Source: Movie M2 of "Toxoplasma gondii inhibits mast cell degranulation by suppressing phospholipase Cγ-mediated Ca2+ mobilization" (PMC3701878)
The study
The authors use RBL-2H3 mast cells, a cultured rat line, to ask whether infection with the parasite T. gondii changes signalling through the IgE receptor FcεRI within the first hour or so. They measure granule release, calcium and protein phosphorylation after adding antigen.

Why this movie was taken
It is the uninfected control for single-cell calcium imaging; a companion movie films cells infected with red fluorescent parasites. Cells carry anti-DNP IgE and are loaded with Fluo-4 (green, brighter when cytoplasmic calcium rises). Multivalent antigen (DNP-BSA, 10 ng/ml), which crosslinks the IgE-bound receptors, is added during the recording; the caption says the moment is indicated in the movie. There is one field of many cells, with green over what looks like a grey transmitted-light image. Confocal images were taken at 0.5 Hz (one every 2 s), and the movie plays at 12× speed. No scale bar or clock is visible in the first and last frames.

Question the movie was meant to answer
Does calcium in individual uninfected cells change after antigen is added, and if so in how many cells, when, and with what pattern over time?

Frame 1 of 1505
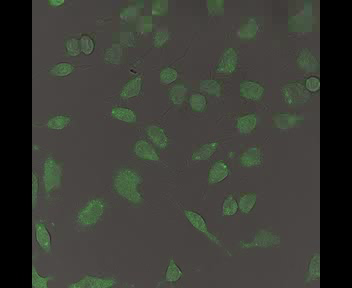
These RBL-2H3 mast cells appear to be at rest, with their IgE receptors armed but not yet clustered. Each FcεRI holds an anti-DNP IgE, and a single bound IgE signals little until multivalent DNP-BSA draws several receptors together. In mast cells generally, Lyn then phosphorylates the receptor tails, Syk is recruited, and PLCγ makes IP3, which releases calcium from the endoplasmic reticulum. STIM1 senses the emptying store and opens Orai1 channels in the plasma membrane, and the sustained entry supports granule release. Store release, entry and re-uptake by pumps can produce a plateau or repeated spikes, so following single cells shows patterns that a population average would blur.

About 35 to 40 cells are in view, most attached and spindle-shaped or polygonal, some with long thin processes. Their Fluo-4 signal is low to moderate and no cell stands out as firing, consistent with pumps holding cytoplasmic calcium low. Fluo-4 is not ratiometric, so the modest differences between cells may be dye loading or thickness; each cell must be judged against its own baseline. Small bright spots in several cells are probably dye trapped in organelles. A touching pair and one lone cell are rounded and dimmer, perhaps loosely attached or recently divided.

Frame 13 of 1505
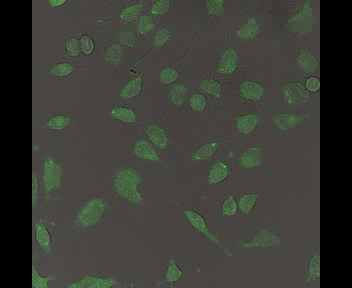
The mast cells are still at rest: Fluo-4 stays at each cell's starting level, with no spike, wave or stepwise rise in any cell I can follow. No cue for antigen addition has appeared, so this reads as pre-stimulus baseline, with pumps and slow leak into the cytoplasm probably in balance. The interval probably covers only several seconds of real time, too short to rule out rare spontaneous spikes.

The bright spot near the tip of one spindle-shaped cell and the one at the edge of its teardrop-shaped neighbour hold their place and brightness. That supports dye held in organelles over local calcium puffs, which in other cells usually fade within a second or so. The cells that gain sharper outlines and texture, mostly in the upper part of the field, do so as the video compression resolves, so this is not a calcium response.

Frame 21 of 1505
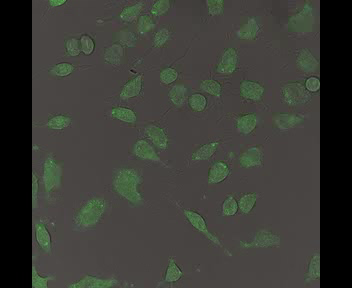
The mast cells remain at their resting set point. Fluo-4 neither rises nor falls in any cell beyond flicker, and there is still no antigen cue, so the IgE-loaded receptors are probably not yet crosslinked. If the movie runs at about 25 to 30 frames per second, this interval spans only 3 to 4 seconds, or one or two new confocal images. It therefore extends the baseline only slightly and could miss a very brief local event.

The bright spots at the spindle cell's tip and the edge of its teardrop-shaped neighbour persist, which again favours dye held in organelles. The thin process that appears at the pointed end of one cell in the central pair is image detail filling in, not a protrusion growing out. The touching rounded pair and the lone rounded cell also keep their shape and low signal, with no sign yet of spreading or detaching.

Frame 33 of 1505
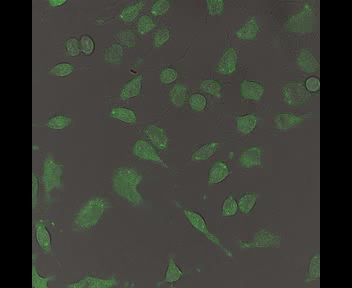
The mast cells are still holding resting calcium. Fluo-4 stays at each cell's own level, with only flicker and no rise that spreads through a cell or persists, and no antigen cue has appeared. At the assumed frame rate this adds about 5 to 6 seconds, or two to three confocal images, bringing the quiet baseline to roughly 13 to 16 seconds. Whole-cell spikes in RBL cells usually last many seconds, so one starting early in this stretch should have shown; slower spontaneous activity is not excluded.

The broad, concave cell and the cell near the field's edge gain clearer margins, and the long spindle cell's tail becomes more distinct. These details sharpen without the cell bodies moving or brightening, so they are probably compression resolving rather than ruffling or spreading. Bright spots at cell margins stay in place, again fitting dye held in organelles.

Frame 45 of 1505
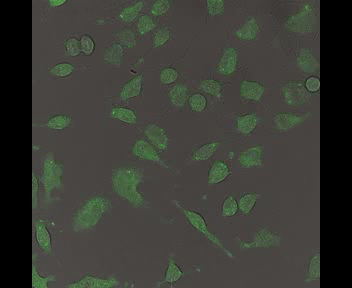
The mast cells have not left rest: Fluo-4 stays at each cell's own baseline, with no whole-cell rise, travelling wave or synchronised step, and no antigen cue has appeared. At the assumed frame rate this adds about 5 to 6 seconds, for a quiet baseline of roughly 18 to 21 seconds. Even once antigen arrives, RBL cells usually respond after a lag of seconds to minutes, because receptors must cluster and enough IP3 must build up, so silence alone cannot date the addition.

The broad concave cell and its oval neighbour change in fine texture but not in overall signal, so this is probably compression rather than local calcium release. The concave cell's small bright spot stays put, again suggesting dye in an organelle. The oval spindle-shaped cell near the field's edge keeps a brighter centre, probably a thicker or nuclear region, since a calcium transient should spread or fade.

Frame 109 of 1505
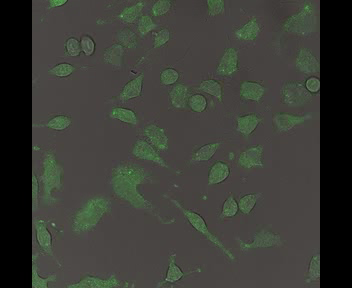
The mast cells stay at rest. No cell shows a Fluo-4 rise that exceeds flicker, spreads through the cell or lasts, and there is still no antigen cue. The movie holds each confocal image for five frames, so one frame is about 0.4 second; this stretch adds about 26 seconds and brings the quiet baseline to about 44 seconds. That is long enough to catch an ordinary RBL calcium spike, so spontaneous firing must be uncommon here, and a later rise in many cells would be hard to dismiss as background activity.

The concave cell has a long, thin process reaching toward the spindle cell, and the triangular cell near the lower edge has one ending in the small bright spot beside it. Both come into view early and then hold their length, so they were probably there already and lost to compression rather than newly extended. The concave cell's bright spot persists throughout, which further favours dye in an organelle over a calcium puff.

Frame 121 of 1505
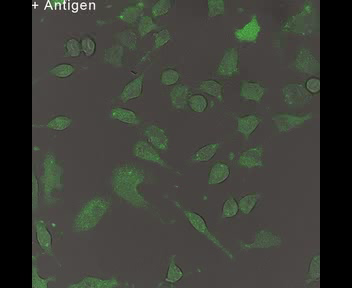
Antigen has now been added, and one mast cell has raised its cytoplasmic calcium. The "+ Antigen" cue appears early in this stretch, and by its end an angular, four-sided cell near the upper edge shines far above its own baseline. Its Fluo-4 is high across the whole cell body, so calcium has already spread through the cell, probably from IP3-driven store release with Orai1 entry beginning. The general loss of signal just after the cue is a decoding fault, not calcium falling, and it hides how this rise began.

The other cells stay near baseline, so the response is not synchronised. The rise comes within about 4 to 5 seconds of the cue at the assumed frame rate, which is fast for 10 ng/ml antigen. Early crosslinking is plausible, but a spontaneous spike or a reaction to fluid addition is also possible. If FcεRI is driving it, more cells should follow, each after its own lag.

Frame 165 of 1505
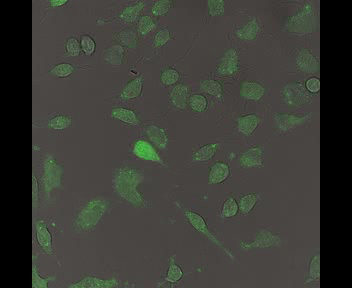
The angular mast cell has cleared its calcium while a second cell, the teardrop-shaped one in the central pair, has just begun to fire. Fluo-4 in the angular cell is halved within about 2 seconds of its bright image and near baseline within roughly 5 seconds, so this was a brief spike. Release probably stopped while SERCA and plasma-membrane pumps removed the calcium, which weakens my earlier suggestion that Orai1 entry was beginning, at least as a sustained flow.

The teardrop cell rises slightly, then strongly in the next confocal image about 2 seconds later, and its whole body lights up about 20 seconds after the cue. That steep rise suggests regenerative store release, with calcium sensitising IP3 receptors. The neighbour beside it stays at baseline, so calcium is not visibly passing between them. A second, later responder fits receptor clustering with cell-specific lags, but two isolated spikes do not yet exclude spontaneous firing.

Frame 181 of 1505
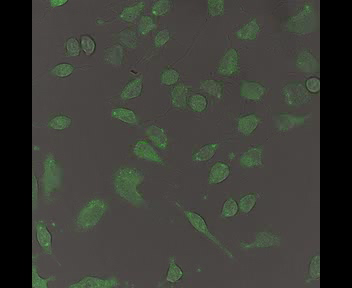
The teardrop-shaped mast cell is now ending its calcium spike, a little more slowly than the angular cell did. Its Fluo-4 stays near its peak for about 2 more seconds, drops by roughly half over the next confocal image and again over the one after, about 4 seconds in all, then declines more slowly until it sits only a little above baseline. That shape suggests release shut off, probably because high calcium inhibits IP3 receptors or the store had partly emptied, while SERCA and plasma-membrane pumps cleared what remained. No plateau follows, so sustained Orai1 entry is not evident here, though a small inflow matched by the pumps would be hard to see.

Around 30 seconds after the cue, no third cell has clearly fired, and the touching neighbour has not lit up. Two brief spikes in two cells, after none during the baseline, lean toward a response to the addition. Weak, early receptor crosslinking could yield such isolated spikes, but spontaneous firing remains possible.

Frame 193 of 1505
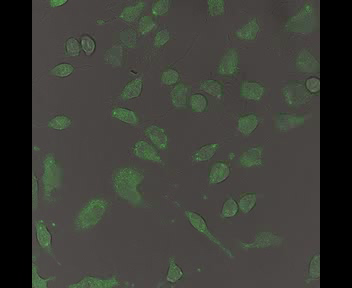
The teardrop-shaped mast cell has finished clearing its calcium and is back at about its starting level. Its Fluo-4 falls slowly, then looks lower still by the end, as the diffuse cytoplasmic signal gives way to the speckled pattern of dye probably held in organelles. Fine texture refreshes across the field at the same moment, so the exact end is uncertain. From strong rise to baseline the spike takes about 11 to 14 seconds at the assumed frame rate, somewhat longer than the angular cell's. The slow tail probably reflects pumps working more slowly as calcium nears rest, perhaps with mitochondria handing back what they took up.

Neither responder has fired again and no third cell has joined, about 35 seconds after the cue. IP3 in the teardrop cell has probably not stayed high enough to hold a plateau, while most cells may still be below threshold as receptors cluster. A field-wide antigen response is not yet visible.

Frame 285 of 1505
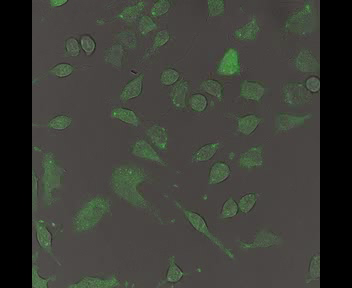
A third mast cell, the tall tapered one below the cells at the upper edge, has abruptly raised its cytoplasmic calcium about 70 to 80 seconds after the cue. Its Fluo-4 is still at baseline about 3 seconds earlier, then high across the whole body. With no visible ramp beforehand, IP3 receptors probably crossed a threshold and calcium reinforced its own release. Sampling every 2 seconds is too slow to show where release started or any wave crossing the cell.

The other cells stay near baseline in the views I can check, although a short spike early in this interval could have been missed. Three well-separated responders, spread over more than a minute, suggest that each cell reaches threshold independently rather than passing on a signal. That pattern fits weak, uneven receptor crosslinking better than a brief disturbance from fluid addition, but with so few responders, spontaneous firing remains possible. Whether this rise ends as a spike or holds as a plateau is not yet visible.

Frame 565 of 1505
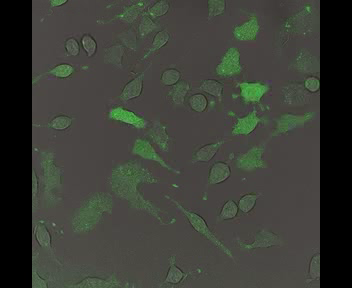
The mast cells have moved from isolated spikes to repeated calcium signalling, and about nine now sit above baseline, 3 minutes after the cue. The angular cell fires again within seconds of the tall tapered one, and both make several spikes 8 to 18 seconds apart before settling onto a raised level. Recruitment then comes in a burst: about 2.2 minutes after the cue the tall, angular and teardrop cells and the two spiny-edged neighbours rise within about 4 seconds of one another, and the short rod-shaped cell and an elongated cell join within the next 6 seconds. The flat cell below the spiny pair follows, and a rounded cell at the field's edge is just starting.

Most responders pulse every 8 to 17 seconds on their own timing, which fits IP3-driven store release alternating with SERCA uptake. The spiny neighbours are the exception: since the burst their rises start within about 2 seconds of each other, perhaps through a shared local signal, perhaps by chance. Troughs that stay above rest suggest Orai1 entry refilling stores, though this is inferred. So many repeating cells make spontaneous firing, which I left open, an unlikely explanation.

The two spiny cells have also developed jagged margins and knobbed extensions, consistent with antigen-driven ruffling. Many cells stay quiet, and their slight dimming is probably bleaching or dye loss.

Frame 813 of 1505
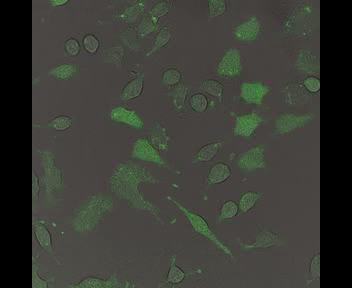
The responding mast cells keep their calcium rhythm 4.7 minutes after the cue, while many new cells join. The two spiny-edged neighbours pulse every 10 to 14 seconds, no slower than before, and in the middle of this stretch five successive peaks coincide within about a second. That is closer than free-running cells need to be and could mean a shared local signal, such as released ATP, though two cells with similar periods can also align by chance. The teardrop cell pulses on its own slower schedule, about every 14 to 19 seconds. The long spindle cell makes four separate pulses and then holds raised calcium, so it changes from spikes to a plateau as the tall cell did.

Rounded form does not prevent a response: the rounded cell at the field's edge fires repeatedly, and the lone round cell in the cluster near the field's centre fires once. The two adjoining cells near the long spindle cell pulse about every 15 to 25 seconds, nearly together, and a flat cell at the lower edge fires three times. One cell of the rounded pair shows at most a small rise lasting about 8 seconds.

The spiny pair have filled in their jagged margins to become broad polygons, and the teardrop cell has widened as its tail shortened. In RBL cells, receptor crosslinking drives actin-based spreading, which probably explains this. The concave cell's process has shortened, leaving its bright spot detached, so that spot is better read as a process tip or adhering fragment than an organelle.

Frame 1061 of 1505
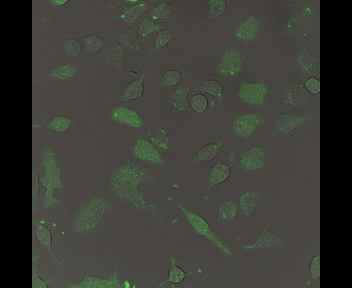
About 6.3 minutes after the cue, the mast cells are still making calcium pulses and recruitment continues. The broad oval cell fires for the first time and then again about 26 seconds later, a small oval cell near the same side of the field settles into pulses every 17 to 20 seconds, and the triangular cell makes several weak ones. The lone round cell in the central cluster, which had fired once before, now fires twice about 20 seconds apart; each pulse fills the whole body and is back near baseline within about 6 to 11 seconds. A tall flat cell is just rising. The spiny pair now pulse more weakly and slowly, about every 13 to 17 seconds, with the lower cell trailing the upper by 2 to 6 seconds. Their earlier alignment has therefore slipped, which argues against tight coupling. The weakening could reflect falling IP3, partial store refilling or dye bleaching.

The rounded pair and the two adjoining cells near the long spindle cell have lost their sharp, dark rims, which suggests flattening; defocus is less likely because other rims stay crisp. The pair shows no clear calcium rise while this happens, so its spreading may need little calcium. The long spindle cell's process has shortened from its bright tip, probably through retraction as the cells remodel their actin.

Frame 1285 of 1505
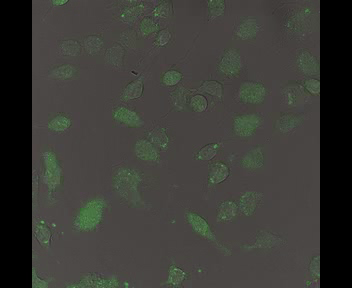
About 6.3 to 7.8 minutes after the cue, mast cells recruited late are oscillating rather than firing once. The tall flat cell and the broad oval cell below it pulse through the whole stretch; their first two rises start 6 to 8 seconds apart, but their last three start within about 4 seconds of each other. The rounded oval cell near the field's centre joins only for the last two. In all three, calcium falls to near baseline within about 5 seconds, rests, then rises again 16 to 18 seconds after the peak. Long quiet gaps with steep rises fit IP3 receptors recovering and stores refilling before each new release. The lone round cell fires 4 to 8 seconds before these three, and a corner cell begins strong pulses of its own, so no common rhythm is evident. The former spiny pair instead stays moderately raised with small pulses in the lower cell, perhaps with Orai1 entry nearly balancing the pumps.

The long spindle, concave and triangular cells appear to lose their thin processes, but they do so together, over about 30 seconds, along with small specks lying between the cells. That points to the focal plane moving off the glass rather than to retraction, so shape changes from here on, including further flattening of the rounded pair, are uncertain.

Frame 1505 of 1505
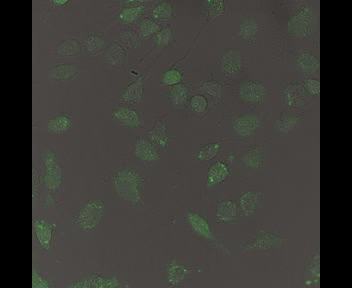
The mast cells are still signalling when the movie ends, 9.3 minutes after the cue, so FcεRI-driven IP3 production probably persists; other work also finds RBL-2H3 oscillations lasting more than 5 minutes after antigen (PMC4133723). Recruitment has not stopped. The teardrop cell's touching neighbour, silent until now, makes a single pulse of about 10 seconds while the teardrop cell stays low, again arguing against calcium passing between them. The concave cell also fires once, the drop-shaped cell beside the small spindle fires three times, 26 to 30 seconds apart, while that spindle stays low, and several cells of the group at the upper edge begin to pulse.

The tall flat and broad oval cells fall out of step and then rise within about 2 seconds of each other in their last two cycles. The broad oval's peaks become lower but the tall flat cell's do not, so bleaching alone is a poor explanation; partial store refilling or weaker IP3 in that one cell is possible. The rounded oval cell now fires about 6 seconds after them, so a fixed rhythm shared by all three is unlikely. The spindle-shaped cell at the field's edge by the broad oval pulses twice more and then stays raised, consistent with sustained entry.

Overall, about 30 uninfected cells responded after antigen, starting at different times and producing single spikes, oscillations or sustained elevations, while some showed no visible response. Granule release is not reported by Fluo-4.

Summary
IgE on each RBL-2H3 mast cell holds FcεRI ready. Antigen crosslinks the receptors, and other work shows that Syk, PLCγ and IP3 then release stored calcium, with Orai1 entry sustaining it. The movie shows no clock, but it holds each confocal image for five frames, so one frame is 0.4 second. The cells stayed quiet for 44 seconds before the antigen cue (frame 111). One cell spiked within about 4 seconds and a second after 20 seconds, but the link of either to antigen is uncertain. The tall tapered cell first fired at 70 seconds. A burst of recruitment followed at about 2.2 minutes, and by 3 minutes about nine cells were raised, most pulsing every 8 to 17 seconds. New cells kept joining until the movie ended, 9.3 minutes after the cue, while early responders dimmed. Some cells also ruffled, widened and flattened. Gradual dimming below the starting level, also in quiet cells, is probably bleaching or dye loss, so late peak heights are unreliable. The late loss of thin processes in several cells at once is probably a focus shift.

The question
Calcium in individual uninfected cells does change after antigen. About 30 of roughly 45 visible cells, counting those cut by the field's edge, made at least one clear rise, and a few more made weak ones; none did so before the cue. First responses ranged from seconds to more than 8 minutes after it. Patterns were single spikes (the concave cell, the teardrop cell's neighbour), repeated pulses (the lone round, tall flat and broad oval cells), and spikes that turned into a sustained elevation (the tall, angular, rod-shaped and long spindle cells). Frames 1 to 109 show the quiet baseline, 121 to 193 the first spikes, 285 the third responder, 445 to 460 the recruitment burst, 565 widespread activity, and 813 to 1505 late recruitment and oscillation. Sampling every 2 seconds could miss small or very brief events. In the companion movie of infected cells, no cell clearly fired within about 100 seconds of the addition and only about nine did later. Adding fluid is therefore not enough by itself to set cells off at once, but without a vehicle addition to uninfected cells the movie cannot prove that antigen caused every event.

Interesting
First, several cells switch mode. The tall tapered cell makes six separate spikes, 8 to 18 seconds apart (frames 285 to 455), then a sustained elevation that slowly fades; the long spindle cell does the same after four spikes (frames 590 to 745). Store depletion may progressively recruit Orai1. Without external calcium, RBL-2H3 cells make only a few oscillations before returning to baseline (PMC4133723), which fits. I am confident of the switch, less so of its cause. Removing external calcium or blocking Orai1 after the spikes should abolish the plateau.

Second, two pairs of cells flatten over the same period (frames 840 to 1060) after very different calcium histories. The adjoining cells near the long spindle cell pulsed repeatedly beforehand, whereas in the rounded pair one cell made only a small rise, near frame 700, and the other none I could measure. Spreading may need only early receptor signals or little calcium. I am moderately sure of the flattening, because other rims stayed crisp. Z-stacks with an actin marker, with and without BAPTA, would test this.

Third, some neighbours pulse together. The spiny pair's rises started within about 2 seconds of each other in nearly every cycle from frame 445 to 805, and the two adjoining cells also pulsed nearly together. The spiny pair later slipped by 2 to 6 seconds, and the tall flat and broad oval cells drifted in and out of step. This could reflect ATP or another local signal, or cells of similar period aligning by chance; I cannot decide between them. Longer recordings compared against time-shuffled traces, with apyrase added, could separate these.

